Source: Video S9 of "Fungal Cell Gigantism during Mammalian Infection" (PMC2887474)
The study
The authors isolate unusually large cells ("giant cells", defined as over 30 µm across including the capsule) of this encapsulated yeast from the lungs of infected mice. They compare their structure, DNA content, growth and interaction with host cells with those of regular-sized yeast.

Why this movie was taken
It is one of two movies of giant cells with mouse RAW264.7 macrophage-like cells; other movies show regular-sized yeast with the same macrophages. Giant cells (mainly strain H99 in this study; strain not stated for this movie) were enriched on 11 µm filters (over 90% giant) and added at 1 macrophage to 2 yeast. Live imaging in a 96-well plate, 20× objective, 37°C, 5% CO2. Single greyscale panel; no fluorescent marker is mentioned. By reference to Video S8, pictures were taken every 3 min and played at 5 per second (1 s = 15 min); the file contains repeated frames, and total duration is not stated. Scale bar 50 µm. White and black arrows in the first frame are not explained in the caption.

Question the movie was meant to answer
How do macrophages and giant yeast cells behave when cultured together?

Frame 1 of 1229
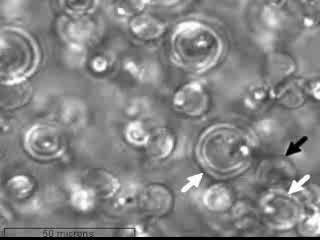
The culture pits mouse macrophage-like cells against *Cryptococcus* giant cells, a size mismatch that should test whether a phagocyte can deal with prey larger than itself. RAW264.7 macrophages normally crawl on ruffling, actin-driven protrusions and wrap membrane around a particle until it closes into a phagosome. A giant yeast resists this through its sheer girth, its thick wall and a polysaccharide capsule that, in other work, makes uptake rare or slow without antibody or complement, though it does not abolish it (PMC2932688, PMC3931709). The experiment asks whether the macrophages contact, engulf or ignore these cells, and whether the yeast keep growing and budding beside them.

At the start, the largest yeast are round, with a sharply refractile double outline that probably marks the thick wall, and granules or a vacuole inside. Their bodies span roughly 20 µm against the scale bar; the capsule is nearly transparent here, so true diameter is probably greater. Smaller, paler, grainy cells of about 10–15 µm lie among them and are probably macrophages, still rounded, though some could be smaller yeast. The unexplained arrows plausibly mark yeast (white) and a macrophage (black). Several cells lie close together, but no large yeast is clearly enclosed, and overlap in depth can mimic contact.

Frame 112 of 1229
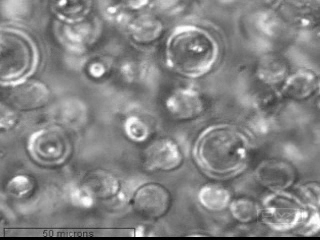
The macrophages are active and probing, but none engulfs a giant yeast. The grainy cell beside the small bright cell near the centre overlaps or touches it, then shifts away and goes from rounded to lobed and angular. The one below the upper giant yeast also loses its smooth outline. Such reshaping on the spot fits actin-driven ruffling, and supports reading these grainy cells as living macrophages. Another becomes elongated against the giant at the left edge without visibly wrapping it, and others stay nearly round.

The giant yeasts hold their position, double outline and size, with no clear new bud. Passive drift would carry them along too, so the macrophage movements are probably their own. Close neighbours repeatedly fail to progress to a phagocytic cup, plausibly because capsule and girth prevent it, though this interval alone cannot separate those causes from slow attachment. One correction: an arrow at a giant yeast switches from white to black, so arrow colour does not reliably mark cell type.

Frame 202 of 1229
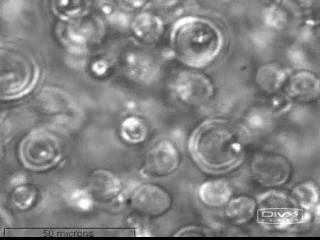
The macrophages keep remodelling their surfaces, but still take up no giant yeast. The largest change is in the one against the left-edge giant: its elongated body flattens into a thin sheet with one crisp edge, filling some 20 µm of the space between that giant and the lower-left one. This fits an adhering macrophage spreading a lamella beside its targets rather than around them. The one between the two largest central yeast goes from lobed to stretched to angular, then ends rounder, without settling onto either neighbour; repeated extension and withdrawal suggests actin-driven probing that finds no lasting grip. The macrophage below it puts out a small projection on its lower side that persists as the cell narrows, perhaps a trailing tail or an adhesive foot. The smooth round cell below that becomes oval, so it may be another macrophage.

The giants keep their size and walls. One correction: they do not all hold position. The left-edge giant shifts by about 5 µm, opposite to the upper giant, so uniform stage drift cannot explain both. Macrophages could be nudging these weakly anchored cells, though fluid flow is also possible. A bright speck beside the upper giant now stands slightly clear of its wall, which argues against an attached bud.

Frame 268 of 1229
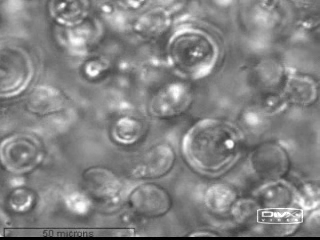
The macrophages are becoming more polarised, but their crawling still doesn't lead to capture of a giant yeast. The one between the two largest central yeast first bunches into a bright, angular shape, then relaxes into an oval several micrometres away from its starting place; some of that late shift is shared by neighbouring cells. Below it, the macrophage's small projection grows steadily into a broad, granular extension, giving the cell a comma shape. This is probably a trailing tail or a new protrusion, since the cell body has hardly advanced. The macrophage above the upper giant stretches against its edge without visibly wrapping it.

The giant at the lower left slides about 8 µm outward in a run of small, even steps during the first half of the interval, while the central giant stays within about 2 µm. A steady slide is what a loosely attached cell would show if the spread macrophage beside it were pushing, though gentle flow could do the same. The giants show no clear bud. The speck beside the upper giant repeatedly meets its wall, so the earlier gap does not rule out attachment. The grainy cell nearby fades late, perhaps by flattening or leaving focus; lysis is not shown.

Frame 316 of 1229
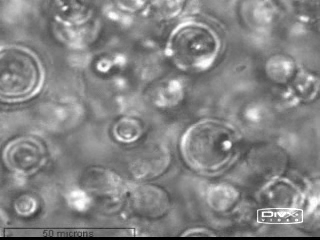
The macrophages keep reshaping without enclosing a giant yeast. The one between the two largest central yeast goes from oval to ragged, stretched and angular, then compact again, with almost no net travel. Its bright internal patch persists throughout, so it is probably a refractile inclusion or a thick part of the cell. Below it, the comma-shaped macrophage fills in its concave side and ends as a broad, faint oval. That favours the extension being spreading cytoplasm over a tail about to retract.

Near the right edge, one macrophage goes from flat and angular to round and bright in the last step. This may be loss of adhesion or early mitotic rounding, though focus also changes and no division is seen.

The left-edge giant slides about 4 µm inward while the macrophage beside it stretches, then fades. The upper giant shifts about 3 µm late, carrying its bright speck along. This strengthens the case that the speck is attached, but it does not enlarge, so budding remains unproven.

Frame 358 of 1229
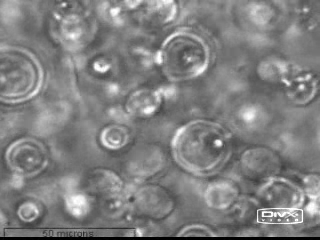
The macrophages stay motile, and the one between the two largest central yeast now appears to do more than reshape on the spot. It narrows to a thin granular bar, stretches away from the upper giant, then bunches into a compact oval about 10 µm away, with a bright lobe behind it. This fits extension followed by rear contraction, the lobe being a trailing tail. But a faint granular cell meets it midway, so the oval could be that second cell. Nearly half the displacement coincides with a late shift shared by the central yeast.

Near the right edge, the macrophage that had rounded up becomes irregular again and stretches toward its granular neighbour without dividing. That weakens the mitotic-rounding reading and favours a temporary loss of spreading.

The upper giant moves about 5 µm, still carrying its speck, which broadens against the wall only at the end, where focus also changes, so this isn't evidence of bud growth. No giant is enclosed.

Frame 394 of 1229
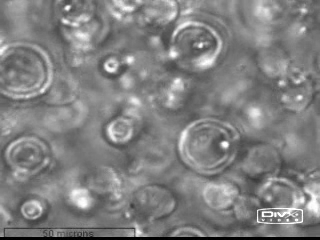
The central macrophage reverses course, so its crawling is still not committed to one target. It draws its bright lobe into the body and throws out a short, pointed process toward the small yeast below it. It then withdraws the process and rounds up while moving back toward the upper giant. This fits a protrusion that fails to gain a lasting hold, with actomyosin contraction probably pulling it in. The lobe lay on the side the cell moved toward, so my trailing-tail reading looks too simple. The cell then abruptly loses its outline, leaving a blurred, granular patch about 13 µm from where it began, a little of that shared with its neighbours. Some faint cells nearby blur too, so leaving focus is likelier than lysis.

In that same step the left-edge and upper giants jump about 3–4 µm, while the lower-left giant barely moves, arguing against uniform stage drift. The upper giant's speck stays at its wall but narrows again, against bud growth. The speck that has lain against the small bright yeast since about frame 300 was missing as the interval opened and returns at the same place without enlarging, so a brief loss of focus is likelier than a new bud. No giant is engulfed.

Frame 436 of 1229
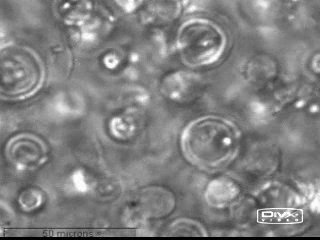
The central macrophage survives its apparent disappearance: its outline returns in the next step, so the earlier blur was a focus change, not lysis. It alternates between ragged and compact shapes, drifts nearer the upper giant and briefly puts out a small process on the side facing away. Faint granular material also spans the gap to the giant. This could be a thin protrusion probing its surface or capsule, but no membrane visibly climbs the yeast's flank.

The small round yeast below becomes the most interesting target. Its clean ring gives way to a granular body with bright inclusions, extending beyond the original outline. A macrophage may be overlying or engulfing it, plausible for prey about 10 µm across, though stacking in depth or a mistaken identity would look similar.

Near the right edge, the granular macrophage loses its compact outline and its bright granules separate, consistent with spreading. The upper giant's speck dims rather than enlarging, further weakening the bud reading. Every giant remains unengulfed.

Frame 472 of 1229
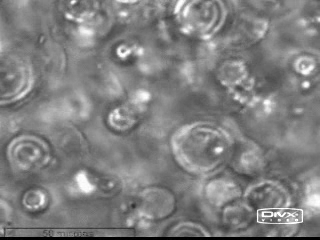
The central macrophage now commits to travel, and a giant yeast is again passed over. It spreads into a broad, smooth-edged oval below the upper giant. It then appears as ragged, granular material along the giant's flank, and finally as a curved-edged cell on the far side, roughly 30 µm from its start if these are one cell. The giant moves about 6–10 µm away meanwhile, so pushing is plausible.

A second macrophage compacts against the central giant's flank, which shifts slightly the opposite way. In the last two steps the giant's outer contour becomes pointed on the side away from that cell, while its inner body stays rounded. A thin macrophage sheet over the yeast could cause this, as could tilt or wall deformation; complete engulfment isn't shown.

Toward the right edge, another macrophage contracts and advances, trailing bright granules, probably a retracting rear, though blebbing is possible. The small granular target gains an extension toward a bright lobe, leaving uptake unresolved.

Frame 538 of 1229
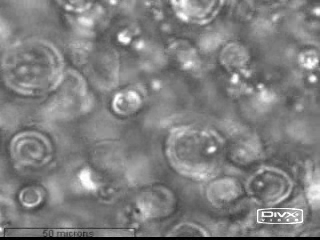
The giant yeasts remain movable rather than captured. The left-edge giant slides about 11 µm inward in successive steps, while the upper giant moves about 5 µm outward and the lower-left yeast barely moves, so uniform stage drift fails again. Ragged, beaded material appears along the left giant's leading flank partway through, then a curved-edged cell, probably a macrophage, lies against it. It could be pulling the yeast, or simply be met by a cell carried by flow.

The central giant's pointed contour does not fully round out: it blunts into an angular shoulder while the inner body stays round. Faint arcs run from the macrophage on the opposite flank around the yeast's upper side, as a thin sheet draped over it would look; tilt or focus through capsule and wall remains possible, and closure isn't shown. Elsewhere two flattened cells with one crisp edge settle beside the lower-left yeast and the small granular target, probably macrophages spreading next to yeast without covering them.

The small target regains a bright ring while the adjoining lobe narrows to a speck, leaving a pale crescent along one side. A macrophage retracting its tail around or over a small yeast would fit, but enclosure isn't established. Near the right edge, the macrophage rounds up beside loose bright granules, supporting shedding or retraction over spreading.

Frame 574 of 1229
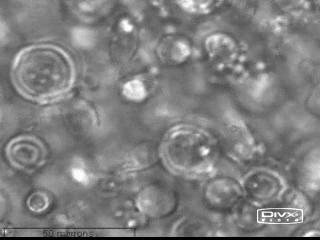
The macrophages keep making contact with giant yeast without closing around them. The clearest new case is beside the central giant: a vague granular patch becomes a thin cell with one crisp edge, then extends a fine process that reaches the giant's flank. This fits a spreading macrophage whose actin-driven edge probes the capsule or wall, though contact in depth isn't proven. On the opposite flank, the other macrophage stretches into a narrow spindle lying alongside rather than wrapping the yeast. The giant's roughly 3 µm late shift is shared by its lower-right neighbour, so pulling isn't needed to explain it.

The left giant drifts about 4 µm further inward, then slows, as the curved-edged cell beside it breaks up and reappears thinner and partly separated. That contact was not a stable capture.

Between the small target and the granular macrophage, an irregular cell rounds up. The granular macrophage becomes bubbly, with more granules clustered beside it, making blebbing or injury more plausible. The target's ring turns into a uniform bright body only in the last step, when focus also changes, so uptake stays unresolved.

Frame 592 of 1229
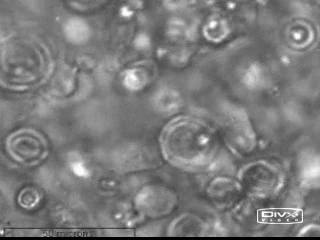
The macrophages still leave the giants free, but the case for uptake of the small yeast strengthens. Its uniformly bright body becomes a ringed, roughly 8 µm sphere again, now with a thin, rounded envelope bulging from one side that persists through the later steps. A macrophage enclosing the yeast would look like this, though one lying over it still could too.

The granular macrophage becomes compact with a short, bead-tipped tail, then tailless and ring-like, moving about 7 µm as the loose granules vanish. This favours rear retraction over injury, weakening my blebbing reading, although granules may also have been left behind or out of focus.

The left giant reverses and moves about 9 µm outward in steps, further than the roughly 3 µm shift shared by the central giant. The adjacent macrophage reshapes and follows, so pushing or flow is possible. Beside the central giant, the spindle broadens along one flank and the thin cell's edge still reaches the other, without wrapping it.

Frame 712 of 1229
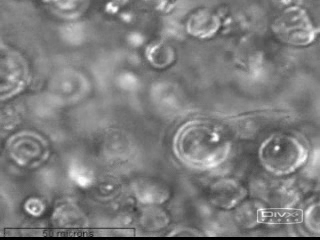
A macrophage is now stretching between two large yeasts without enclosing either. Beside the central giant, the spindle first bunches, then flattens into a faint, curved-edged sheet toward the yeast at its lower right. A thin strand, probably its drawn-out edge or tail, finally arches from near the giant past that neighbour. Both yeasts move outward by about 13 µm, then jump partway back, while the lower-left yeast stays put. Shared traction is plausible, but local flow isn't excluded. The thin cell on the giant's opposite flank is left behind, so its contact was not a lasting grip.

The small target's envelope tightens into a ring with a bright crescent on one side, and after an early retreat the unit travels about 15 µm. A motile macrophage carrying an internalised yeast would fit, though release and drift remain possible.

At the lower left, a macrophage spreads with a small ringed body inside its outline, possibly a swallowed small yeast. The cell later compacts and the ring is no longer distinguishable, so uptake there is also unproven.

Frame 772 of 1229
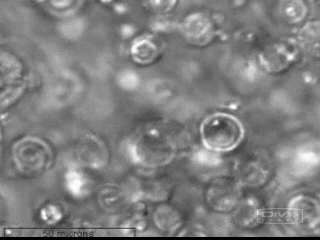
A macrophage appears to have pulled two large yeasts along without swallowing either. The strand arching past the central giant shortens, and a blunt, curved-edged sheet draws in over that giant's shoulder, then settles as a darker, granular body on the half facing its neighbour. This is plausibly one cell reeling in its extended edge by actomyosin contraction. Streaky material also seems to fill the gap, but much of its brightness belongs to an unfocused body that stays put after both yeasts have moved on, so the bridge is less secure than the sheet. The central giant moves about 18 µm inward and the neighbour about 25 µm, so their centres close from roughly 31 to 26 µm. The lower-left yeast shifts only about 3 µm, the opposite way, ruling out uniform drift; local flow remains possible.

As the sheet draws in, the central giant's bright inclusion swings round by roughly 70°, so the yeast is probably rolling under the pull. Its outline weakens where the macrophage overlies it, though focus may contribute. The neighbour keeps its sharp wall throughout, so there is no sign of damage; bright beads beside it late on could be remnants of the strand.

The small target now shows a distinct ring inside a broader rim as it moves about 6 µm. This fits a yeast inside a phagosome, but a yeast's own vacuole could look similar.

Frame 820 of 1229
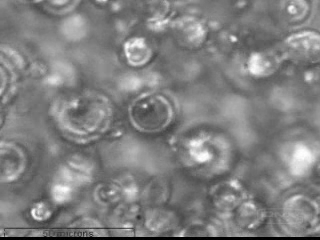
A macrophage now seems to be carrying the two large yeasts as a pair, and the central giant may be partly or fully wrapped. Both travel about 28 µm inward in fairly even steps with their centres still about 25 µm apart, while the lower-right yeast barely moves. Crawling with maintained grip would explain this better than further shortening between them, though the lower-left yeast also shifts about 9 µm the same way, so local flow may contribute.

The central giant's single wall becomes a layered, grainy rim around most of its circumference, with a bead-tipped tail toward its neighbour. This fits a macrophage sheet over the yeast; focus or capsule and wall tilt could mimic it, and closure isn't shown. My statement that the pair moved without uptake is therefore less secure for this giant.

Behind them, a granular macrophage moves onto a stationary bright body and becomes broad and round, suggesting overlap or engulfment. The small target loses its distinct outer rim, leaving uptake unresolved.

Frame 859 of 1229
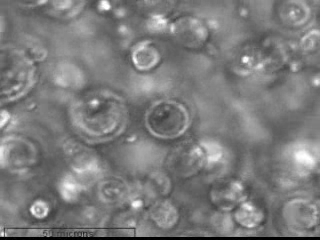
The macrophage that seemed to cover the stationary bright body now comes off it, so that was probably overlap in depth rather than engulfment, correcting my last note. A small granular bulge appears on one side, then grows into a separate rounded cell about 15 µm across while the bright body stays behind as a blurred disc.

The case for a wrapped central giant also weakens. Its grainy rim becomes two smooth rings midway, turns grainy again and finally smooths. A closed macrophage sheet should be steadier, so changing focus through wall and capsule could explain much of this; partial cover remains possible. The tail shrinks to an isolated bead, leaving no visible bridge, yet both large yeasts change direction together: after easing a little further inward they go back about 8 µm with their centres still 26 µm apart. Reversing as a unit would suit a shared attachment, but nearby yeasts shift about 4 µm the same way, so flow probably contributes.

Toward the upper right, a compact macrophage stretches into a spindle, then becomes a ragged cluster of bright granules, fitting spreading or injury.

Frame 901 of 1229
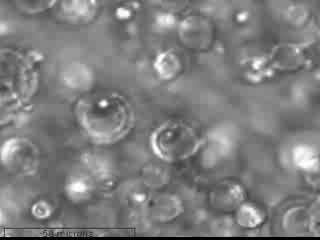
A macrophage probably still links the two large yeasts, so I was wrong to let the missing bridge suggest they had separated. A faint, taut-edged sheet spans the gap midway through the interval, with the isolated bead at its opposite margin, as expected of thin cytoplasm stretched between two attachments. Toward the end the bead disappears and the sheet grows fainter, but a thin line still joins the yeasts' facing sides; it drops out only in the last picture, where compression hides faint detail across the field. Meanwhile the neighbour moves about 9 µm, the central giant only 2–3 µm, and their centres part slightly, from 26 to 28 µm. The link is therefore being stretched rather than pulling them together, and release isn't shown.

The granular macrophage beside that neighbour loses its separate outline early, just as the yeast's single smooth wall gains extra contours and later a small point. It may be spreading over the yeast, although tilt or focus could double the wall and no closed envelope is shown.

Toward the upper right, the ragged macrophage regains an angular, continuous outline beside its granules, favouring spreading over lysis.

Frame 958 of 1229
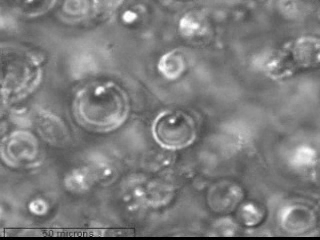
A macrophage is still holding the two large yeasts together. A thin sheet with a straight, taut upper edge comes back into view between them and sharpens late, while a narrower bridge joins their facing sides. Both yeasts move about 5 µm the same way with their centres still about 29–30 µm apart, while the lower-right pair barely moves. This fits a lamella under actomyosin tension, although the left-hand yeast shifts about 3 µm the same way and flow may contribute.

The neighbour loses its extra contours and point, regaining a round, sharply refractile wall, which weakens the case for wrapping.

Below it, a smooth round cell becomes broad, ragged and granular, probably a spreading macrophage. Left of the central giant, an elongated granular cell appears, probably another flattening or entering focus. Near the top, a bright granular body moves about 10 µm onto a round cell; engulfment or overlap is possible.

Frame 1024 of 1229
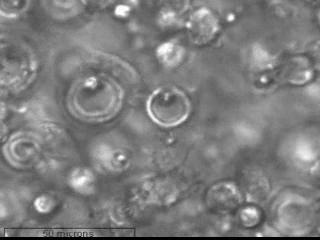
The macrophage between the two large yeasts seems to be losing its broad hold on the smaller one. Its straight edge first bows, then comes clear of that yeast, and the sheet lengthens over the central giant's shoulder before ending as a blunt, rounded lobe. Loss of tension after an adhesion lets go would look like this, though an edge sliding out of focus could too. A beaded thread still joins their facing sides until it fragments late, as in a drawn-out retraction fibre. The neighbour then takes its largest step, about 3 µm, but the central giant moves about 2 µm at the same time and the centres stay about 29 µm apart, so flow may be carrying both. My reading of a sustained, taut link now looks too firm.

The elongated macrophage at the left spreads granular cytoplasm over one flank of its yeast without visibly closing around it. Near the top, the bright body and the round granular cell appear separately, favouring overlap over engulfment.

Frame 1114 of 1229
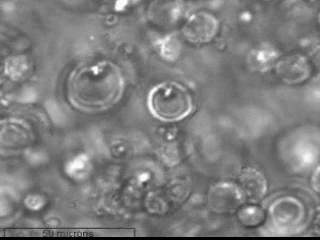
The macrophage's hold on the central giant has weakened and may have ended. The blunt lobe over that yeast's shoulder first straightens and reaches back into the gap, almost to the neighbour, so it is still probing. It then turns granular and ragged and loses its edge, leaving scattered granules and a grainy patch on the shoulder but no visible bridge. Retraction would explain this, though thin cytoplasm may have left focus. The two yeasts still sit about 29 µm apart and shift the same way, so their earlier joint travel is weaker evidence for macrophage traction than I suggested.

At the left, the macrophage draws its broad, angular sheet into a narrow granular crescent following the yeast's upper and inner flank. This may be a partial phagocytic cup, but overlap could mimic it and closure isn't shown.

Below the neighbour, a thin, curved-edged cell contracts into a compact granular body with beads nearest the yeast, probably remnants of a withdrawn process. The ragged macrophage below it resolves into several ringed bodies, which could be vacuoles, swallowed small yeast or clustered cells. The neighbour's small point returns without enlarging, so it isn't good evidence of a bud.

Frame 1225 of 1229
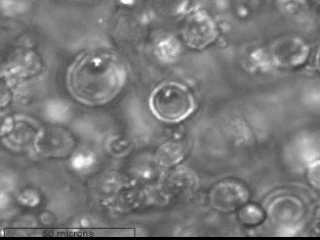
The macrophages end the movie still crawling and spreading, with no giant yeast clearly engulfed. The one at the left does not close its crescent over the yeast. Its granular cytoplasm advances and fades, then a flattened cell with a central disc, probably its nucleus, emerges alongside the yeast's inner flank, meeting it only along one curved edge. My partial-cup reading now looks unlikely; probing followed by spreading beside the target fits better.

At the lower right, the granular macrophage leaves its round neighbour and loses its compact outline. A broad, thin sheet with a sharp edge then appears about 20 µm away, plausibly the same cell flattening, though another could have entered focus. The ragged group briefly extends a curved edge and draws it back, favouring clustered living macrophages.

The central giant shifts about 3 µm, its neighbour only about 1 µm, with no visible bridge. Its outer contour opens on one side, which tilt or a thin overlying macrophage could cause. Neither yeast clearly grows or buds.

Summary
The macrophages probe and crawl among giant yeast about 20 µm across (visible body, capsule not clearly seen). Actin-driven protrusion and actomyosin contraction probably drive this, but without a marker cell identities stay tentative. I give times as frame numbers: a new picture comes every 6 frames, so at 3 min per picture the roughly 205 pictures span about 10 h.

Up to frame 436, the macrophages mostly reshape, spread and withdraw beside giants. By 472, one apparently travels past the upper giant. Around 538–592, macrophages lie along giants, and a small yeast about 8–10 µm wide gains an envelope suggesting uptake. Between 592 and 838, the central giant and a smaller neighbour (visible body about 15 µm) move together, then reverse together by 859, with a strand or sheet seen between them at 694–772. Macrophage traction and flow could both contribute. The link reappears as a thin sheet at 868–1012, reaches out again near 1050, and no bridge is visible by 1114. At 1225, macrophages still spread and the two yeast remain sharply walled, at about the diameters they had earlier. Neither clearly grows, buds or is damaged. Not every giant could be followed throughout.

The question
The movie answers this partly. Macrophages remain motile, repeatedly approach giants and extend thin processes along them (202, 574), but show no clear complete engulfment. The best candidates did not hold up: the central giant's grainy rim changed with focus (820–859), and the crescent at the left gave way to a cell lying alongside its yeast (1114–1225). Giants were displaced, most strikingly together (712–820), but showed no clear damage. In infected mouse lungs, other work likewise found the largest yeast touching phagocytes but never inside them, while yeast up to 10 µm were taken up (PMC2887476). In the study's companion movie of regular-sized yeast (Video S5), macrophages come to contain yeast about 5 µm wide, though the imaging looks different and conditions may not match.

The movie cannot show why uptake fails. Size, capsule and lack of opsonins remain possible. Overlap in depth, focus changes and unlabelled membranes prevent a firm count of contacts or uptake.

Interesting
1. Two large yeast travel as a pair (712–820), with their centres closing from about 31 to 26 µm, and then turn back together (838–859). A macrophage attached to both could drag prey it cannot swallow. I am moderately unsure, because flow may contribute and part of the apparent bridge is an unfocused body that stays behind. Membrane-labelled macrophages, inert tracer beads and myosin or actin inhibitors would test this.

2. The central giant's bright inclusion stays on one side through 574 and drifts only slightly by 748. It then swings through most of a quarter-turn by 784, just as the macrophage sheet draws in over the yeast, and ends about a quarter-turn from its start. The yeast may have rolled under the macrophage's pull, suggesting weak anchorage. The change and its timing are fairly clear, but the inclusion could have migrated inside the cell. Wall-bound fluorescent spots and a lipid dye would separate these.

3. The small yeast's envelope moves with it (592–772), while giants remain without clear uptake. This could reflect a size limit on phagosome closure. Confidence is low: the ring could be a vacuole, its rim is lost by 820, and the body becomes irregular and granular after about 1057, so even its identity as a yeast is uncertain. Three-dimensional membrane imaging and inside–outside staining, using size-graded yeast and matched opsonised or capsule-free particles, would test it.

